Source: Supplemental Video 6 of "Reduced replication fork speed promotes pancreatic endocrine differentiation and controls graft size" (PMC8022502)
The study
The authors differentiate human pluripotent stem cells toward insulin-producing cells, add compounds that interfere with DNA replication or the cell cycle, such as the DNA polymerase inhibitor aphidicolin (APH), and test differentiation, growth and function.

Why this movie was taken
It is one of six live-imaging videos (Supplemental Videos 1–6) cited together for clusters cultured with or without APH, followed from day 15 of differentiation, when APH was added. The caption does not say whether this one is control or APH-treated, so the condition is unsure. The cells are most likely the MEL1 human embryonic stem cell line with GFP at the insulin gene; green reports insulin-GFP expression. Single panel, labelled 20x, Mono, Beacon 3 of 6. The printed clock reads 00:00:12 in the first frame and 102:29:59 (interval 206 of 217) in the last usable one, about 30 min per interval. No scale bar.

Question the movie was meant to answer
Does insulin-GFP signal change over time in this field, and if so when, where and how?

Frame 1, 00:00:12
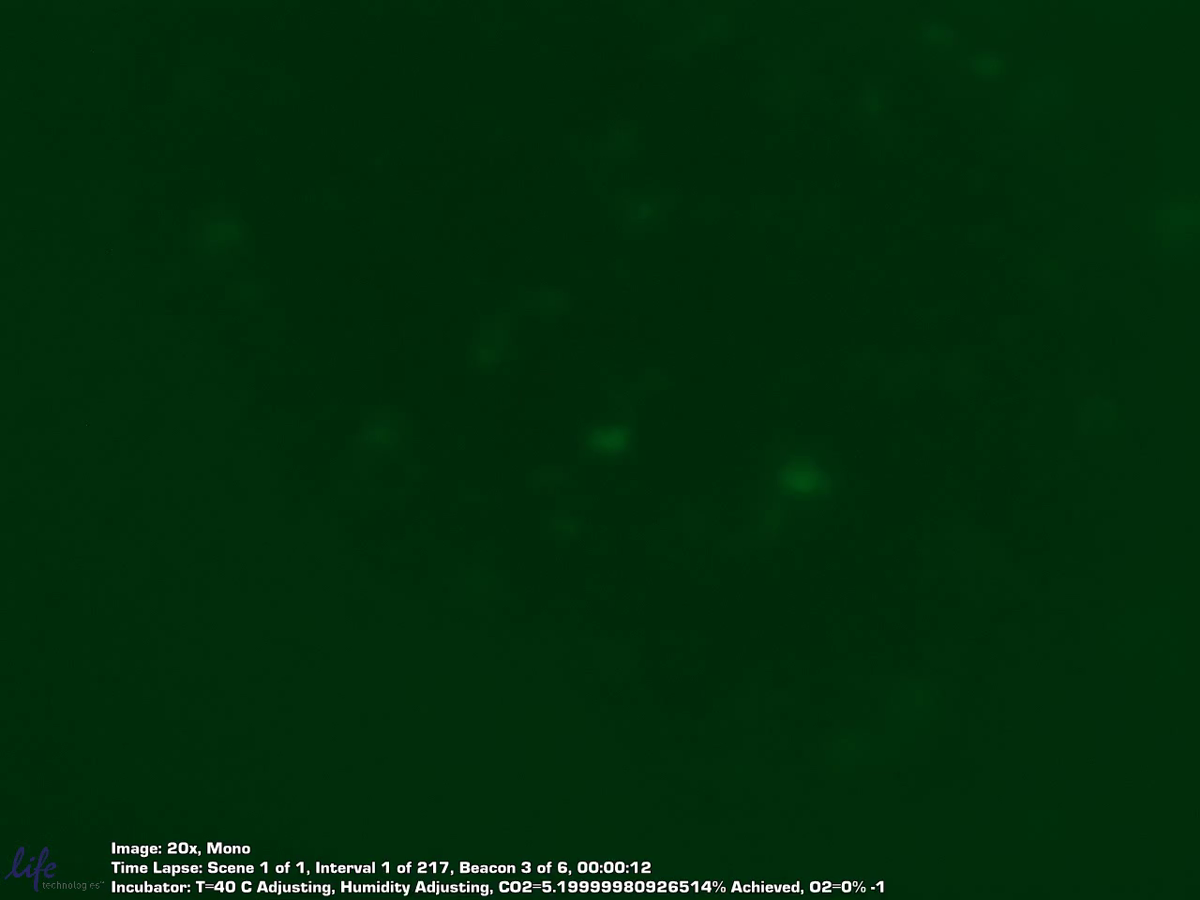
At the start of filming, the insulin gene appears active in only a few scattered cells: two stand out, about ten others glow faintly, and the rest of the field is near background. This fits a population at the threshold of endocrine differentiation, around day 15. Unlabelled cells cannot be seen singly, but the cluster shows as a faint, broad shadow against the glow of the medium, so the labelled cells are probably a small minority of it; the exact fraction is unknown. Blurred spots suggest cells at different depths in a thick cluster, and some may be autofluorescent or dying cells.

From other work, pancreatic progenitors divide while expressing PDX1 and NKX6.1. A transient pulse of NEUROG3 then drives cells out of the cell cycle and toward endocrine fates, and beta-like cells turn on insulin. In the MEL1 reporter, GFP is made from the insulin locus, so it reports activity of that gene rather than hormone secretion. GFP must be made and mature, and it persists for many hours, so brightness lags the promoter and falls slowly.

Aphidicolin blocks replicative DNA polymerases, stalling S phase. The experiment asks whether limiting replication changes how many progenitors commit to, or maintain, insulin expression. Whether this cluster received the drug is unknown. An increase could mean newly activated cells, more GFP per cell, or cells moving into focus.

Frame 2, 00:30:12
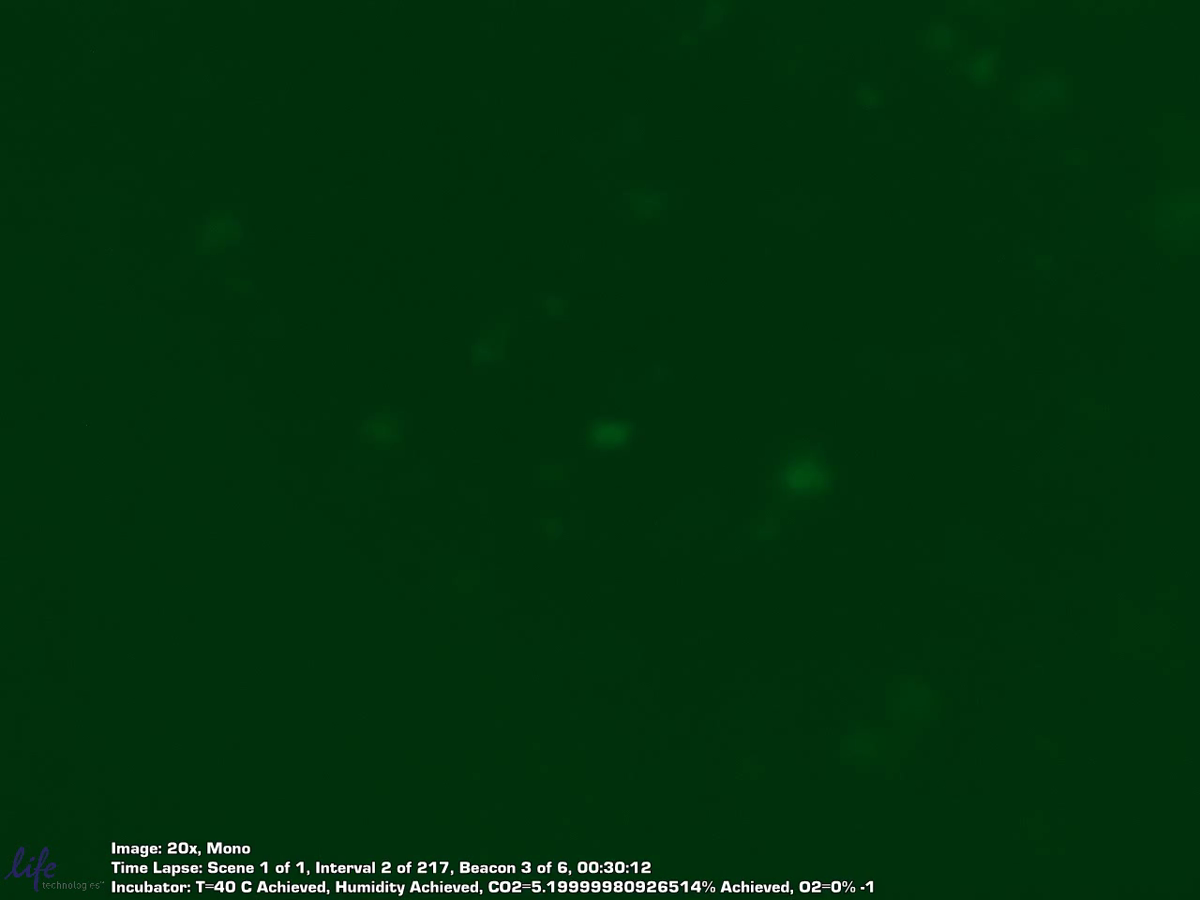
The insulin-expressing population has not measurably changed in this half hour: the same two bright cells and most of the same faint ones persist in nearly the same places. This is expected, because a cell newly switching on the insulin gene must transcribe and translate GFP and then let it fold and mature, which usually takes longer than one interval, while GFP already made lasts for many hours.

A few faint cells toward the cluster's outer regions are slightly easier to see and others are blurrier, but the background has also risen a little. Cells at different depths shifting relative to focus probably explain this better than new insulin expression, especially as the incubator was still adjusting in the first frame and has only now reached its set conditions. The cells' steady positions suggest they are held in the cluster rather than drifting as loose debris, though autofluorescence remains possible. If APH is present, no effect on the reporter is visible yet.

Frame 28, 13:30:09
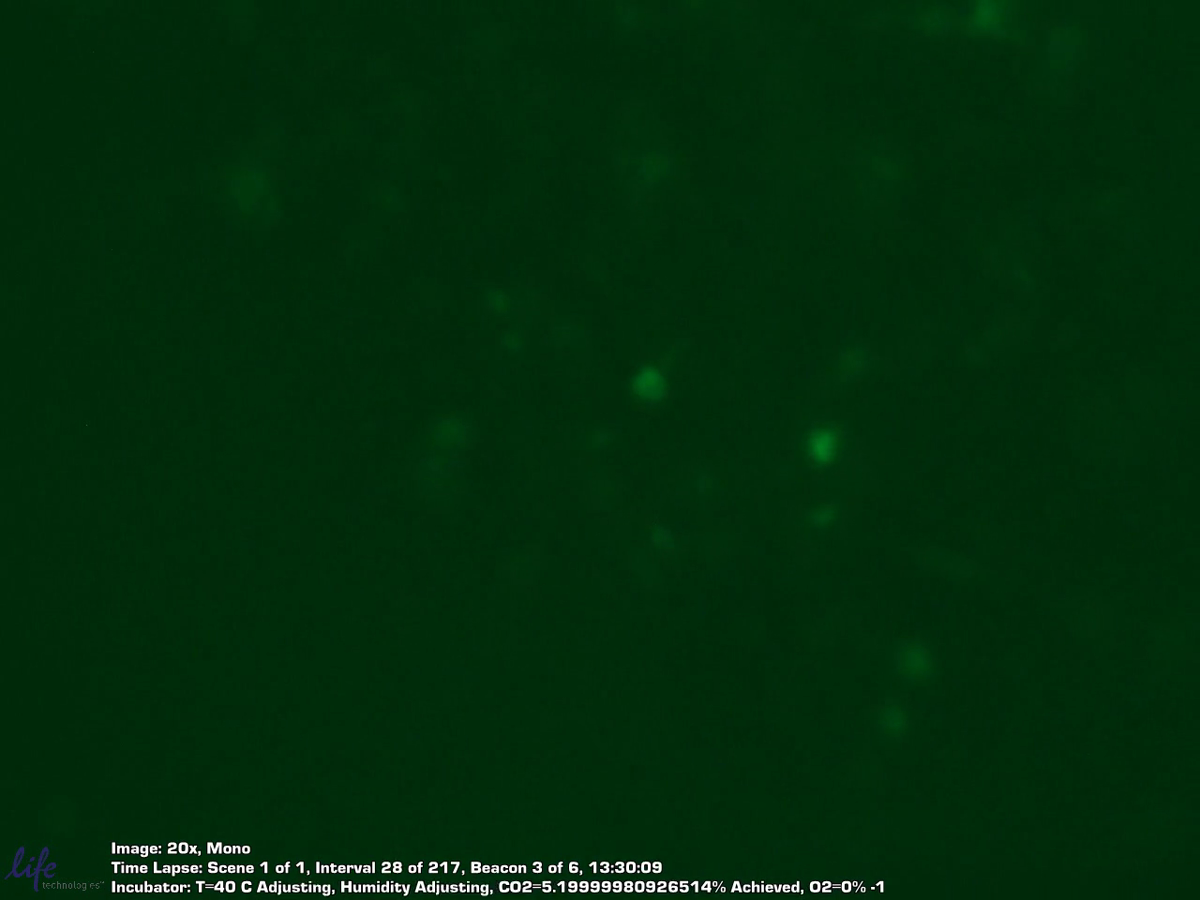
Over these 13 hours the insulin-expressing population remains sparse, but its two prominent cells probably accumulate reporter. Summed signal from each rises by roughly 40 to 50%, which continued insulin-gene activity adding stable GFP faster than it is lost would explain. Peak brightness is a poorer guide: the central cell sharpens at about 5 h, softens by 7 h and recovers by about 9.5 h, as a cell moving through focus would, while its neighbour becomes compact mainly by 11.5 h. No wave of newly positive cells appears; the faint cells now easier to see, such as one beside the brighter cell, were mostly detectable before.

Most labelled cells have shifted together, as expected if the cluster or stage moved, while smaller changes in spacing suggest that the tissue is also rearranging or rotating. A thin, faint strand beside the central cell, hinted at by 1.5 h and clearer from about 9.5 h, may be a protrusion or a separate elongated cell.

The incubator is adjusting again, so its initial status was weak evidence for a warm-up effect. Neither condition can be inferred from this modest change.

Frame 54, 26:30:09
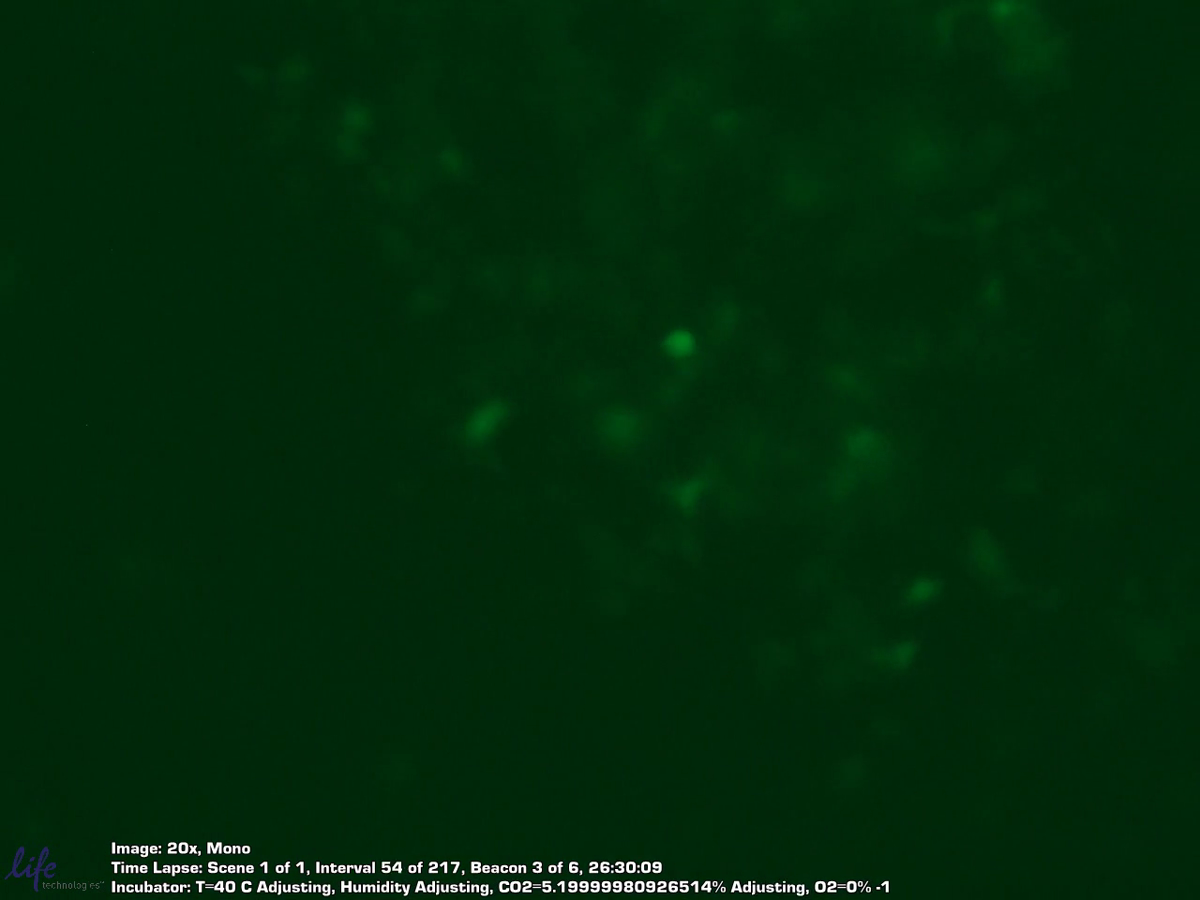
The insulin-expressing population is now growing slowly: more cells in the cluster carry detectable insulin-GFP, though most remain dim. From about 18 to 20 h, a cell below and beside the central one emerges from near background, and a faint smudge at the cluster's flank becomes a distinct elongated cell. By 24 to 26 h an angular cell below the centre is also clear, and faint, blurred signal spreads through the upper part of the cluster. Areas outside the cluster stay dark, so this is not a general rise in background.

The gradual, unsynchronised gain fits individual cells activating insulin or accumulating GFP at different times, although some were faintly present before. Focus still contributes: the central cell stays bright while its neighbour, formerly brightest, dims and blurs, probably by moving deeper rather than losing stable GFP.

The lower labelled cells move toward the centre, suggesting compaction or rotation of the cluster. The condition remains unknown.

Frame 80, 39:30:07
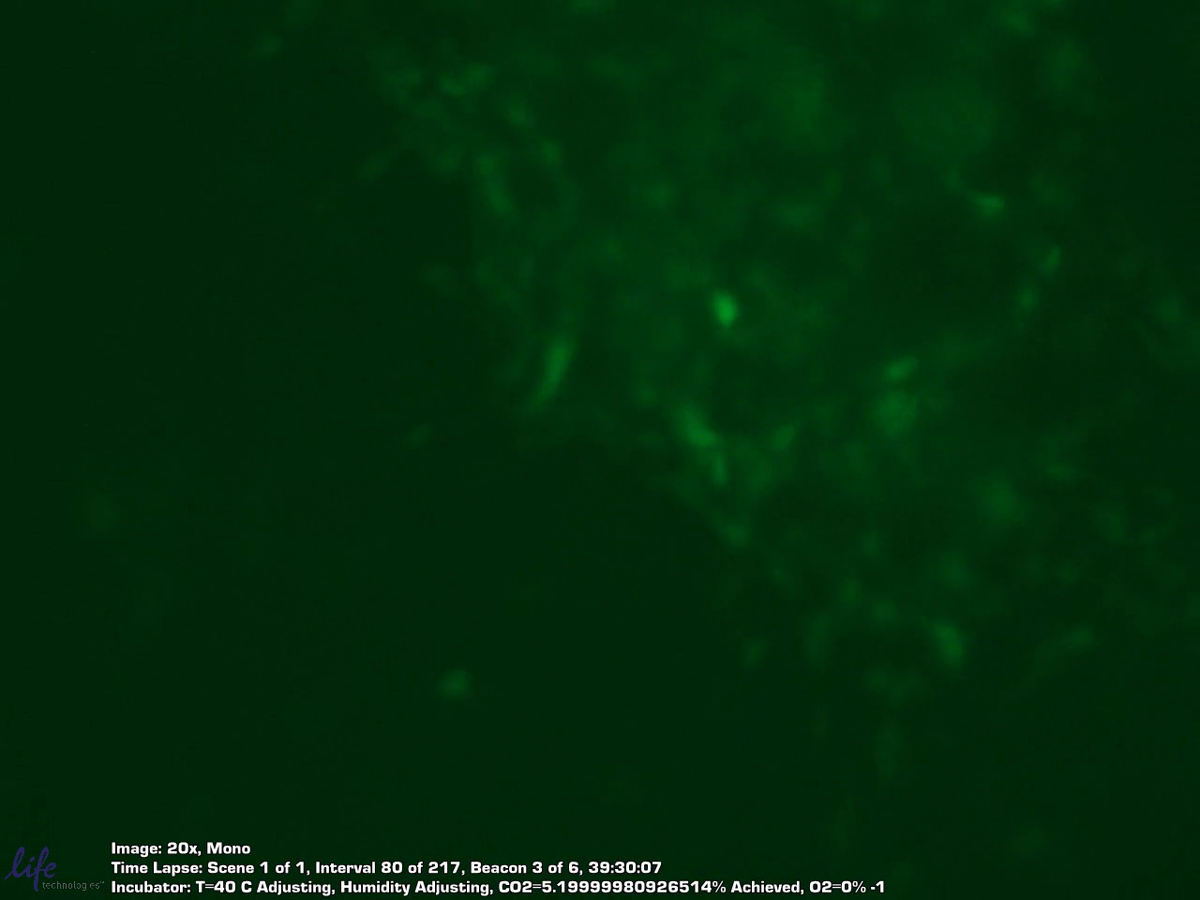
The insulin-expressing population broadens: low-level insulin-GFP is now detectable in many cells along the cluster's margin and through its interior, while the central cell remains the brightest. The gain is gradual. The margin begins to fill by about 31 to 33 h, dim cells multiply toward the lower end by 33 to 35 h, and a dense patch below the central cell is clear by 37 to 39 h. Since the space outside stays dark, this probably reflects more cells activating insulin and accumulating GFP, helped by parts of the cluster coming into focus. One cell that brightens around 33 to 35 h and then fades more likely changed depth than lost its stable GFP.

Border cells now lie stretched along a sharper edge, as cells under surface tension might, and the flank cell lengthens as it shifts inward. Lower labelled cells no longer approach the centre, however, which weakens my simple compaction reading. An isolated spot outside could be a shed cell or debris.

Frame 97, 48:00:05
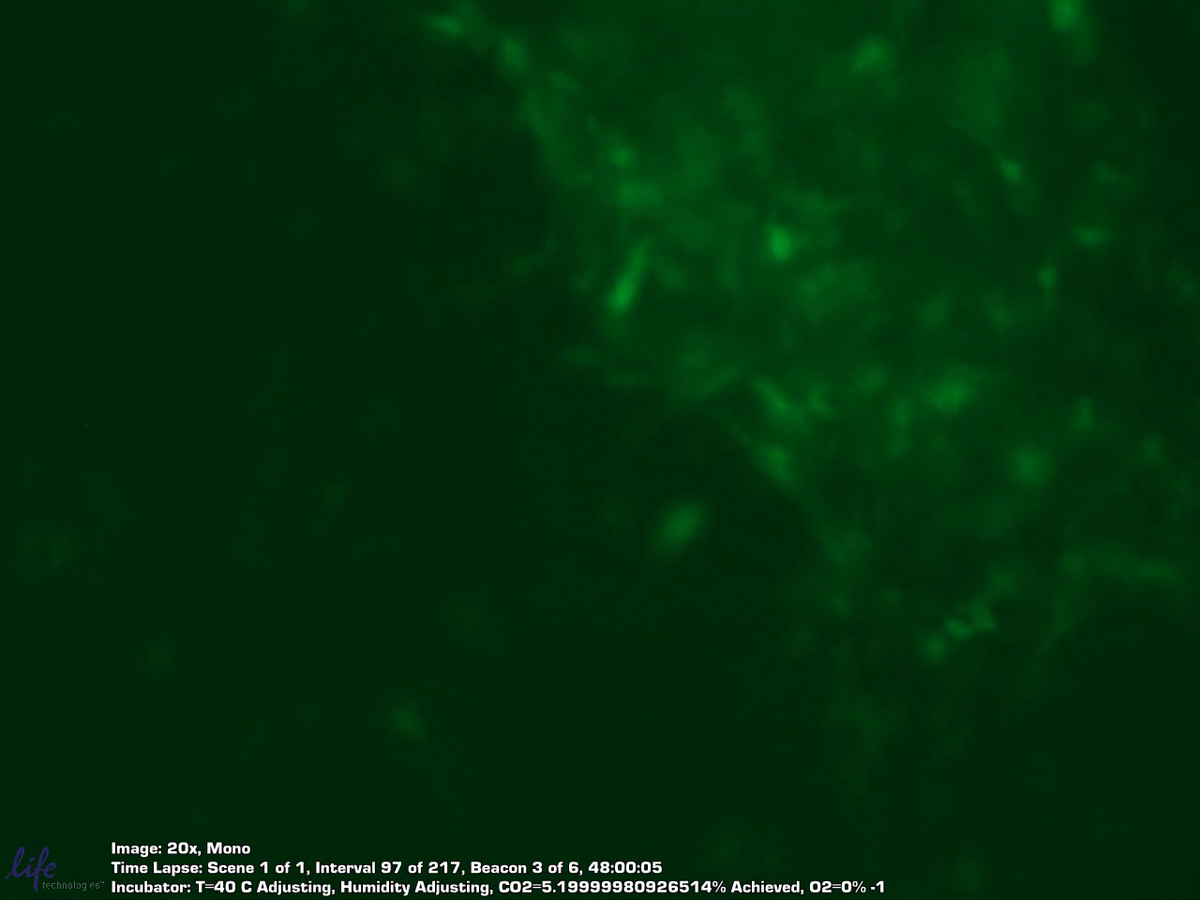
The cluster's edge is now retracting inward while insulin-GFP keeps accumulating. The flank cell and upper border advance farther than the interior cells, closing the gap to the central cell, while the isolated spot outside moves the opposite way, so stage drift cannot explain this. Lower cells become more widely separated from the central cell, suggesting directional contraction rather than uniform compaction. Thin, stretched profiles along the border fit cells under tension, probably from actomyosin pulling through cell contacts, although neither is labelled.

A labelled cell or small clump appears beside the lower margin by 42.5 h, stands clear of it by 44 h and remains outside at 48 h. It may have been left behind or shed; its survival is unknown.

The interior gains diffuse signal, strongest around the central cell and upper flank. Summed insulin-GFP in the field rises by about 40% in this interval, so crowding and overlap, which only redistribute existing GFP, cannot account for all of it; continued insulin-gene activity is the likelier main cause. The central cell dims near 44 h and then recovers, which fits a focus change. The condition remains unknown.

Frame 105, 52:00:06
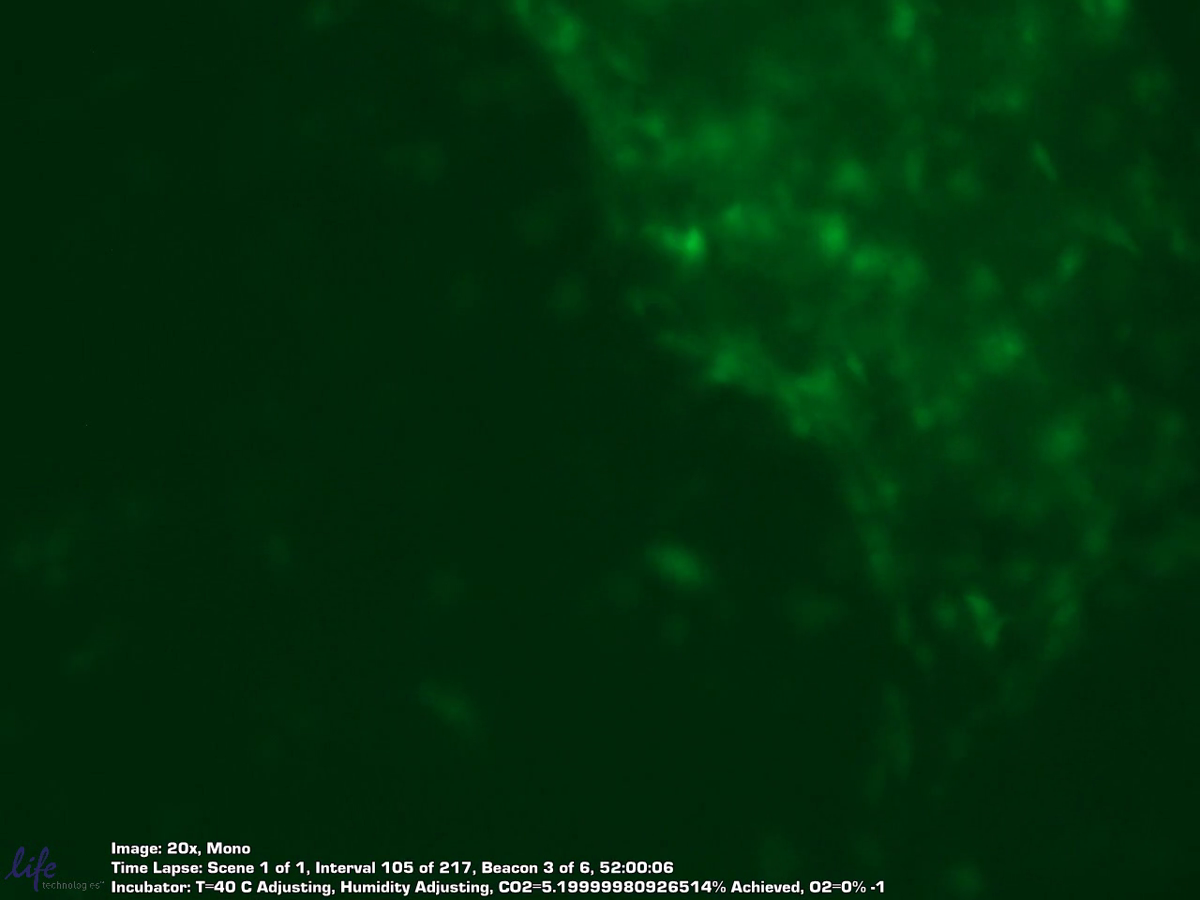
The cluster keeps pulling inward, and its insulin-expressing cells are carried along while changing shape. The flank and central cells advance steadily together, narrowing the gap between them only slightly, while the lower margin folds into a deeper curve. One faint outside spot shifts the same way, so drift may contribute, but lower cells move only a little over half as far, which still favours uneven tissue contraction.

The flank cell shortens from a spindle to a compact body by about 49.5 h, and has an irregular outline with a small outward extension by 52 h. It may have lost tension or tilted end-on; no separating daughter cells are visible, so division is unsupported. The cells below it bunch into a thicker border.

Insulin-GFP looks stronger in the flank cell and along the border, where compaction concentrates it, but the field's summed signal also rises by about a tenth as the labelled area shrinks. Existing GFP packed closer would not add to the sum, so production probably continues, in newly activated or already positive cells. The cell outside the margin turns and moves first toward the cluster, then away, so it is probably loosely attached or free rather than steadily migrating.

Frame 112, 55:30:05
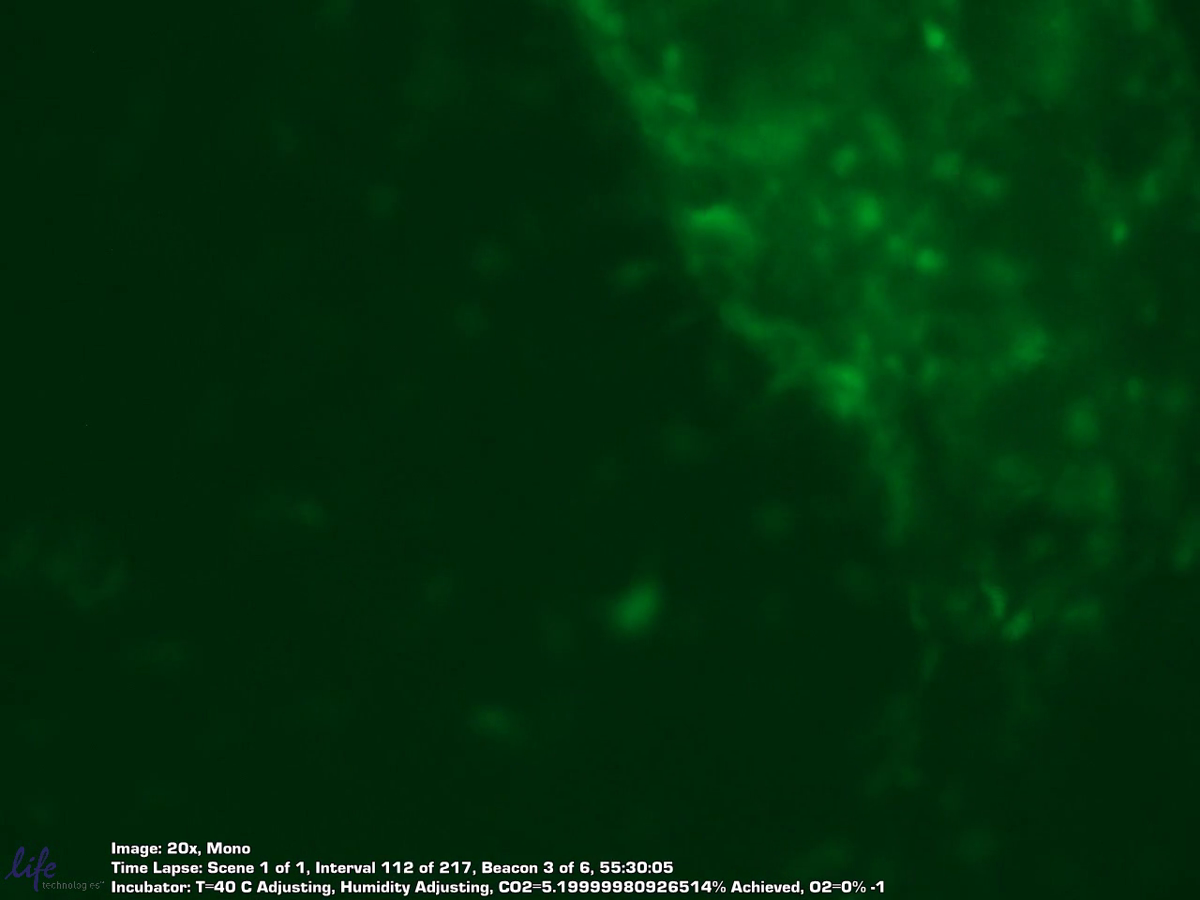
The cluster keeps retracting, but its insulin-expressing cells now travel more as a block. The flank cell, central cell and lower margin shift inward by similar amounts, and the flank-to-central gap stops narrowing. Cells lower down still lag, and the strand linking the margin to them thins and fades at its far end. Fine, faint projections trailing outward from the margin around 54 to 55 h could be retraction fibres, tethers left as an edge pulls off its substrate.

The flank cell appears beside a dimmer partner at 54 h, then the pair becomes a horseshoe by 55 h and a bright cap by 55.5 h. Overlapping neighbours or a cell curling around an unlabelled one fit better than division.

Insulin-GFP still accumulates: its summed signal rises by about a tenth in 3.5 h although the labelled area shrinks, so the reporter is probably still being made rather than only packed more tightly. A single cell beside the central one becomes compact and brighter, perhaps through focus.

The two labelled bodies outside approach each other while changing outline. This makes active crawling more plausible than I suggested earlier, although passive movement is still possible.

